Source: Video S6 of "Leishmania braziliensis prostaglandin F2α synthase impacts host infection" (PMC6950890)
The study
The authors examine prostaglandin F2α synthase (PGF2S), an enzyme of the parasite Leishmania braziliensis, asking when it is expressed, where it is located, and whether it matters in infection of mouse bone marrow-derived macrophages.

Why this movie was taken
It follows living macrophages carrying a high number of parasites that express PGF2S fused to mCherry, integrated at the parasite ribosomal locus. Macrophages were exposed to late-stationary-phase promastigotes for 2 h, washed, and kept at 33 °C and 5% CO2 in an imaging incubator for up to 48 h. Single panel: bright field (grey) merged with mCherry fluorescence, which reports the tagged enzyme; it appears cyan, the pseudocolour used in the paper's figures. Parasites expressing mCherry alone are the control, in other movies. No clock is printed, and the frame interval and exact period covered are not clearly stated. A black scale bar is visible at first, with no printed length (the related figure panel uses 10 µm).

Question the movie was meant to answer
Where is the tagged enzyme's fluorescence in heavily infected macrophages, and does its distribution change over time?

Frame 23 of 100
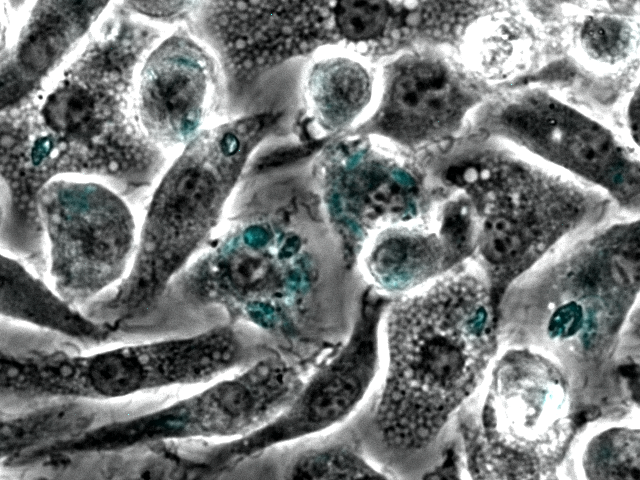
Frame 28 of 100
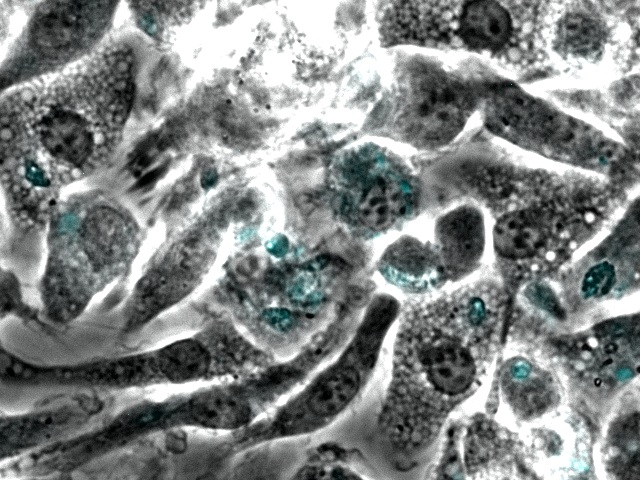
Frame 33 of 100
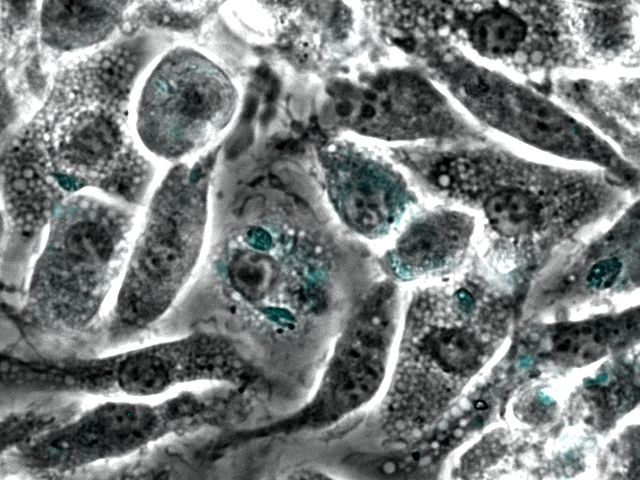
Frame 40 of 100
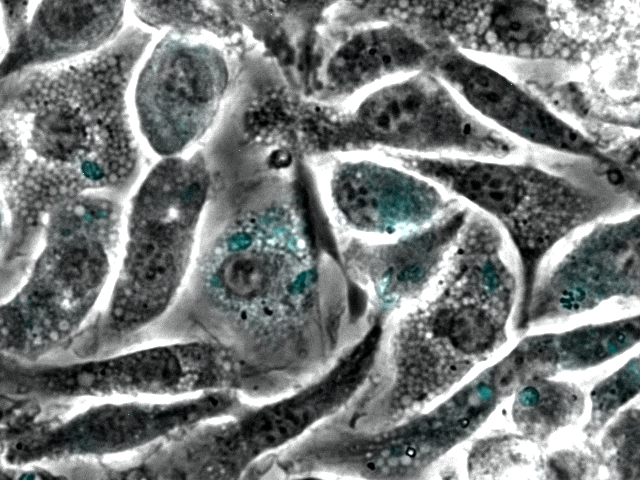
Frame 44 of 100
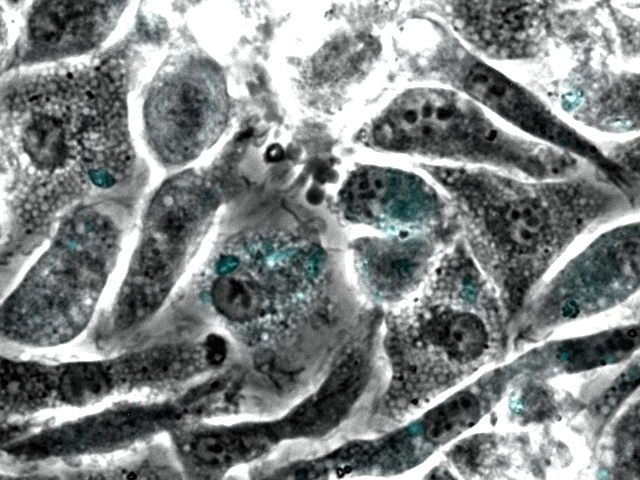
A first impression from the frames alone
Parasites lose compact label host by host, as if each macrophage sets the time. Seen: compact bodies in the elongated host fade together from about frames 18 to 28-40. The small host touching it still has compact bodies at frame 40 and is evenly hazy by frame 49. The central host loses its bodies gradually up to frame 100. Known: macrophages differ in activation and phagolysosome maturation, and parasites in one host share that environment. Inference: timing clustered by host suggests a host-level switch, such as lysosomal killing or vacuole permeabilisation. An independent clock in each parasite would scatter the times within hosts. The number of hosts is very small.

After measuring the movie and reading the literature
Parasites sharing a host often fade hours apart
In one infected macrophage about seven fluorescent parasites lost their shape within roughly two hours while haze spread through the cell, but in four of the seven macrophages scored the parasites faded at least five hours apart, so a clock set by each host is not supported as a general rule.

The decisive tests of cause, parasite viability and vacuole integrity, cannot be run on these movies. What can be asked is whether parasites sharing a macrophage lose their compact label together.

The first reader saw this in one host, then in its neighbour, with a third fading slowly, and proposed that each host sets the time. Video S5, the fluorescence channel of the same field, gives a cleaner view. Figure 5 implies 18 min per frame.

The striking cell is real. In the elongated host about seven bodies lose their spindle shape between frames 18 and 25, about two hours, leaving puncta until about frame 34. Compact signal falls to a tenth of its peak as the diffuse level doubles. The small neighbour changes around frames 44-49, but holds only about three bodies and is partly covered by a floating cell.

The rule does not hold. Of seven hosts scored, three were tight (range 8 frames or less) and four wide (17 to 69 frames). Only the elongated host was tight with more than three bodies. In the independent S1 field none of three hosts repeated its collapse, and two were wide. The central host, which the reader took as a third timing, scatters over about 61 frames by eye; its early losses are doubtful because compact signal recovers by frame 38, but the last three scores still span 32 frames. Clustering by host gave p = 0.094 in this field, 0.12 with S1, and 0.67 without the elongated host. The samples are small and I scored them unblinded, so a weak or occasional host effect remains possible.

The likeliest account, at about even odds, is degeneration parasite by parasite or clump by clump, with label spilling out. The paper's Figure S2 shows parasites per 100 macrophages falling from about 600 to 165 in a day. Two results count against it. Haze rose measurably in only one of four hosts. And mCherry-only parasites also decline, yet the control host followed kept a compact body throughout, which favours the authors' idea of enzyme release. Their text reports dispersion at about 18 h but, as far as I read, no timing per parasite or host.

Left as new is a small comparison of timing in seven hosts, with one synchronous collapse worth testing in 3D with viability and vacuole-damage markers. Fig. 3 and Figs S1 and S3 were not viewed as images.

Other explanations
1. Host-level switch in every macrophage (first reader): about 7%. For: E, and weakly S and S1c (3 of 7). Against: 4 of 7 hosts wide; p = 0.094 and 0.12, and 0.67 without E.
2. Switch in some hosts only, or shared by parasites in one vacuole or clump: about 20%. For: E; clumps in C (frames 24-28) and S1b (28-34) change together while other bodies in those hosts persist. Against: E's bodies lie all round the nucleus; no vacuole visible; the clump pattern was noticed afterwards and not tested.
3. Release of the enzyme from live parasites (authors' reading): about 15%. For: faint haze in E before collapse; compact body kept in the control host. Against: the bodies themselves collapse, and parasite numbers fall. It does not by itself explain timing.
4. Focus, host rounding or bleaching: about 8%. For: single plane, frame 37 out of focus, overlying dead cells, total signal of C falls from about 266,000 to 81,000. Against: a separate upper-left body stays bright to frame 100, and E's haze rises.

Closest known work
PMC6950890 (opened; source), nearest: same dispersion and same cells; left as new is only the timing of loss within versus between 7 hosts.
PMC7386624 (opened, passages): L. infantum in RAW cells deform and die when vacuole maturation is blocked. Same: parasite degeneration depends on host trafficking. Differs: drug treatment, another species; no synchrony within a host in the passages read.
PMC10443809 (opened, passages): L. major, host death and transfer; passages returned did not address synchrony.
Abstracts only: PMC2998430 and PMC3279510 (live imaging of Leishmania vacuoles), PMC3084250 (phagosome maturation by stage), PMC2374696 (Leishmania proteins, including one in macrophage cytosol).
8 searches gave no paper testing parasite-loss times within versus between macrophages; they cover titles and abstracts of open papers only.

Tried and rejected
Automatic linking of single parasites: tracks merged and jumped in crowded hosts, so its per-body times are not used. Peak counts per host: no steady fall, noisy once haze appears; does not support the visual losses. Median diffuse level: diluted by cell edges; replaced by the 75th percentile of the opened image, which rose clearly only in E. Opened percentiles for control haze: missed haze that is visible, so that null was discarded. Resampling of E's range: chosen after the fact, not used as proof.

